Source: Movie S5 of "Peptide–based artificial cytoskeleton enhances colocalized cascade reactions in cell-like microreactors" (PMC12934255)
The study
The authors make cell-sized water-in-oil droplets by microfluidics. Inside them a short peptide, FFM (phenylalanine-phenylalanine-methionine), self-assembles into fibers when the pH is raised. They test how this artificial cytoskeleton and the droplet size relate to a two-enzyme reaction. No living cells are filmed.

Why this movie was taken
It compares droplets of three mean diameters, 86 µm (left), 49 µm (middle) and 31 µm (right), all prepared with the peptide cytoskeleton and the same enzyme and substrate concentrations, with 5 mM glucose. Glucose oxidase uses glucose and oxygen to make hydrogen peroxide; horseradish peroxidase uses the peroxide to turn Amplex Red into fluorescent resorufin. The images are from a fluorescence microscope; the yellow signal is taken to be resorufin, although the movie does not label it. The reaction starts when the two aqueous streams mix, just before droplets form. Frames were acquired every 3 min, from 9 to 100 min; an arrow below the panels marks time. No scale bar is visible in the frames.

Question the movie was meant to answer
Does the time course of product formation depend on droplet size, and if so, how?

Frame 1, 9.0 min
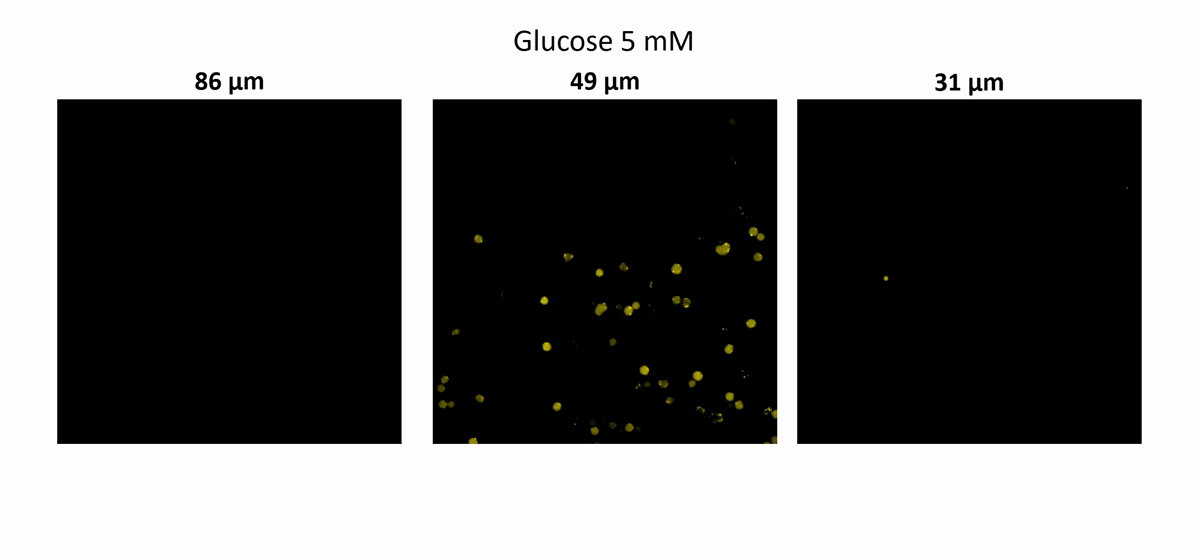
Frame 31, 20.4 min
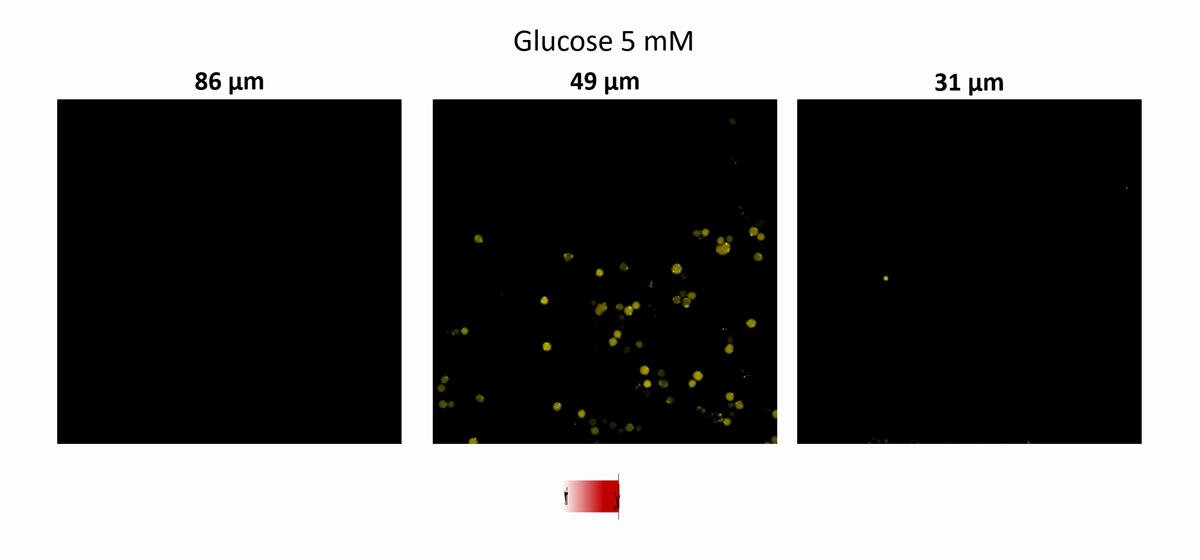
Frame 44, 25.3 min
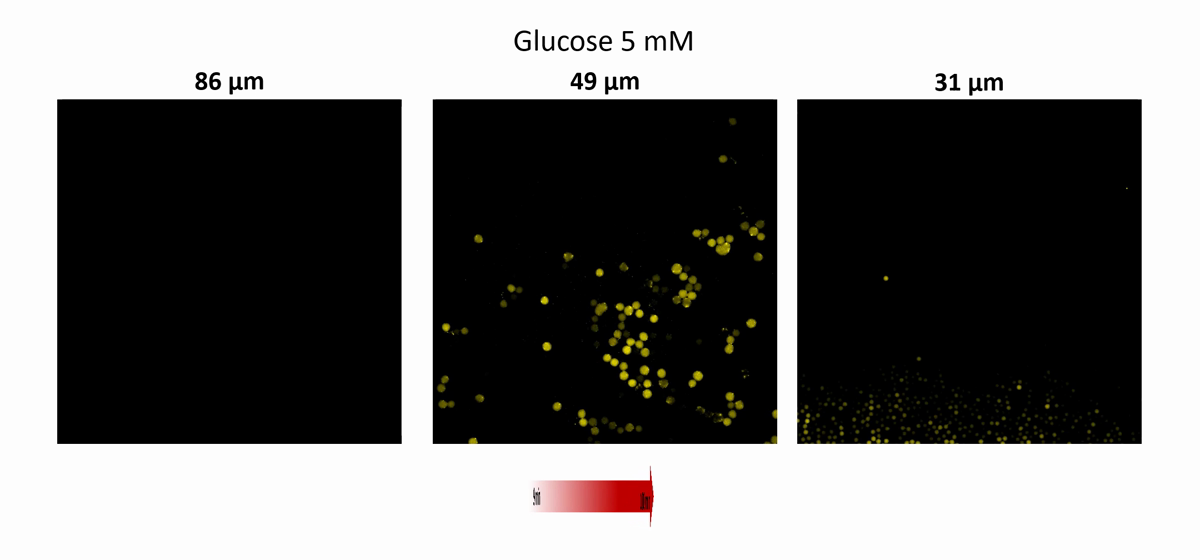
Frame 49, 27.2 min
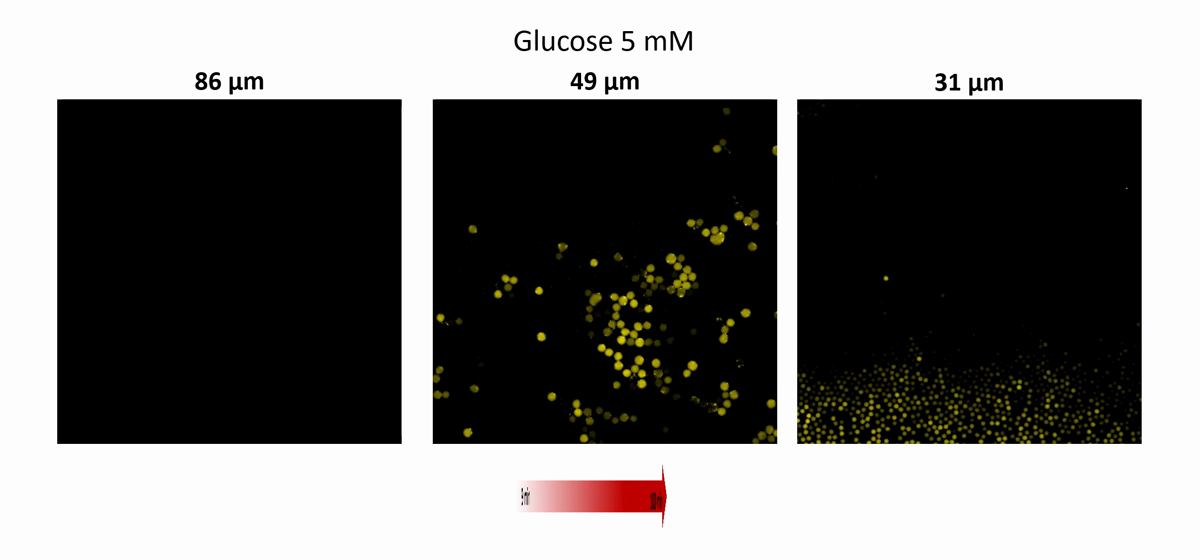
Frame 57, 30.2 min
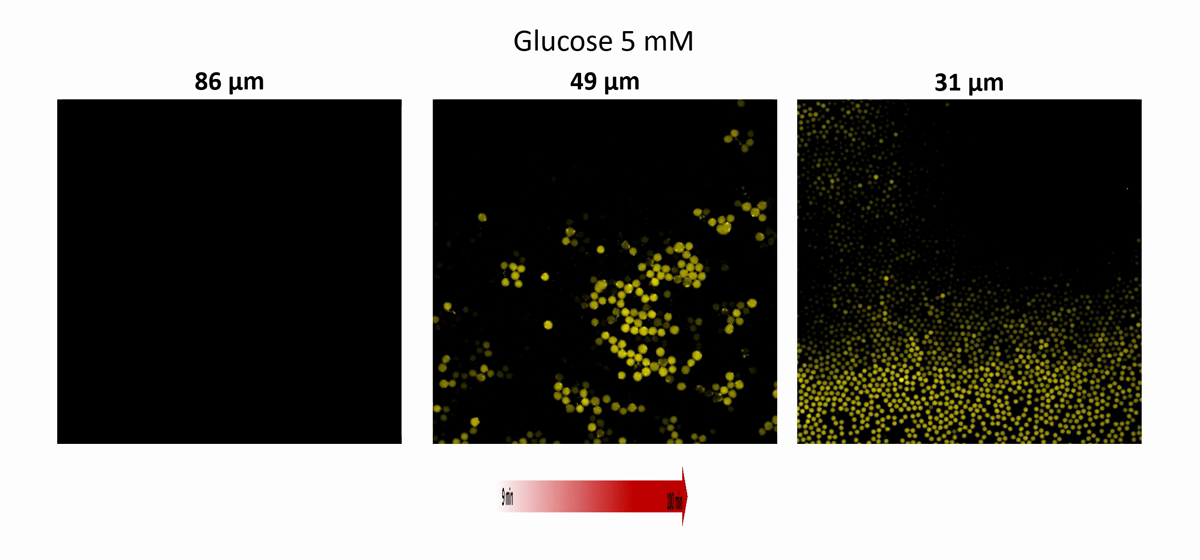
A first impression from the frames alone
Early onset coincides with loose packing in the two smaller sizes. Frames: the 31 µm border that lights first is the side that later opens into voids, and the 49 µm half with most early droplets retains most gaps, while late-lighting fringe and pockets fill in as tightly packed droplets. Inference: droplets with more oil and fewer neighbours may share less competition for oxygen, so crowding rather than diameter alone could set timing. That would confound the size comparison, because packing differs between fields. Alternatives are older droplets collecting on that side, or gaps that are unlit droplets.

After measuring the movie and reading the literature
Loose edge lights first in one droplet field
In the one field of the smallest droplets, the loosely packed side lights first and the tightly packed corner last, but the middle-sized field does not show this once droplets that light late and dimly are counted, and nothing here shows that crowding is the cause.

The cause is untested: there are no oxygen readings, isolated droplets, repeat fields or filling times. What can be tested is whether early lighting goes with loose packing. It does in 2 of 4 fields.

In the single 31 µm field (3069 droplets) onset is later where packing is tighter (rho 0.60-0.73, beyond a spatial-shift null). The bottom, 40-46% covered, lights around frames 56-62; the upper right, 60-66% covered, around 86. Brightfield in Fig. 6C shows the same oil-rich bottom and left at 9 min, before fluorescence, so these voids are not unlit droplets, and they did not open only later.

In the 49 µm field (1144 droplets) the claim is not confirmed. Most gap area at frame 104 fills with late, often dim droplets (70% in the top half, 57% in the bottom). Onset is then unrelated to packing (p 0.73-0.80), or weakly and non-significantly related at a stricter threshold (rho up to 0.22, p 0.14). Some evidence leans the other way: the earlier-lit bottom half keeps more dark gap (1591 v 895 px), and droplet number density gave rho 0.29-0.36 before frames were registered. Brightfield shows an even layer.

Movie 4, whose droplets are outlined before lighting, repeats the relation modestly (rho 0.40-0.46, p 0.014-0.06). Movie 3 does not.

Does crowding delay the reaction? In 31 µm, onset is chiefly a front from bottom and left. Removing a smooth position trend leaves 0.06-0.17, and packing tracks onset within the upper bands only. Position, oil, filling order and oxygen access are therefore not separable. The 86 µm field has visible oil between droplets but reacts last, so packing does not explain the reported size order. I favour, as inference, a supply front from one side, perhaps oxygen, which the authors say the enzyme depends on. Droplet age is a serious rival.

A caution about the comparison remains fair: one displayed field per size, onset varying across each, and oil flow changing with diameter. The 86 µm panel is also at about twice the magnification and is exactly black at sampled frames up to 90, although Fig. 6A shows its droplets faintly lit at 9 min, so the movie hides its early signal.

The paper does not discuss packing or fronts. The nearest paper I opened, PMC7697390, reports gas exchange between droplets in the same oil with an effect of barrier density. What is left as new is a one-field coincidence with a modest echo in one other movie. A decisive test would compare isolated and crowded droplets of one diameter at matched age.

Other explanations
(1) Droplet age or filling order. Droplets were collected in a pipette tip, then injected into a 7 mm-wide trap chip, so the first-lit side may be oldest. Fits ordered fronts; against, neighbouring 49 µm droplets differ widely in onset. In 31 µm, regional median onset spans about 30 movie frames (56 to 86), about 11 min on the supplied time scale. That could fit a filling delay; filling times are unreported, so not excluded. About 20%.
(2) Exchange of peroxide or resorufin from lit to unlit neighbours. New droplets touch lit ones more often than local candidates: 31 µm 0.37 v 0.27, falling to 0.49 v 0.45; 49 µm 0.69 v 0.52 at frames 68-74, falling to 0.76 v 0.71. Small, no significance test, and any front gives it. About 10%.
(3) Gaps are unlit droplets. Supported for most 49 µm gap area; excluded for the 31 µm border by brightfield.
(4) Drift or evaporation opens voids later. Contributes to late enlargement: lower-half shift up to 6 px at frame 236. Loose border predates onset.
(5) Size or fibre differences within a field. Spacing versus onset: rho -0.04 (49 µm), -0.14 (31 µm), -0.01 and -0.03 after position. Fibres are not visible, so fibre differences are untested. About 10%.
(6) Display clipping. The 86 µm panel is exactly zero at sampled frames 3, 60 and 90 whereas Fig. 6A shows all its droplets faintly lit at 9 min. Onset means crossing a display threshold; order within 31 µm was the same at thresholds 60, 80 and 110. About 5% as the cause of the pattern.

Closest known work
Nearest opened: PMC7697390 (selected passages). Same: HFE-7500 with PFPE-PEG surfactant; gas passes between droplets, and its abstract says the density of the droplet barrier affects crosstalk. Different: ammonia and a pH dye, not an oxygen-using cascade, and the passages I read have no map of onset against packing. What would be left as new is only the one-field coincidence of a lighting front with loose packing in a GOx-HRP droplet layer. PMC12934255 (source, opened): same data, oxygen dependence stated, no packing analysis. PMC6778136 (abstract only): small molecules leak between fluorosurfactant droplets, basis for rival 2. PMC5196434 (abstract only): no proximity effect in the GOx-HRP cascade, bears on the source's mechanism. Searches (40 and one result shown as 33/32) match titles and abstracts only and found no report of onset mapped against packing.

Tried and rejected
49 µm number density gave rho 0.29-0.36; not relied on because early frames were unregistered, and it weakened to non-significance with area fraction on registered frames; both the metric and the registration changed, so I cannot say which mattered. Reference frame 152 in 49 µm gave similar weak values (0.03, 0.22; a check, unregistered). Thresholds 60, 80, 110 left 31 µm unchanged. Movie 3 was repeated at a later reference to include late droplets: still not significant. A dark circle in the Movie 4 no-fibre panel was checked as an oxygen source: nearby droplets did not brighten (20 v 20), against a bubble effect but uninformative because that panel hardly changes. The 49 µm neighbour test before frame 62 was ignored because of the shift. A per-droplet 86 µm test was not done: droplets move and are squeezed late. The partial and band correlations in 31 µm have no spatial null.

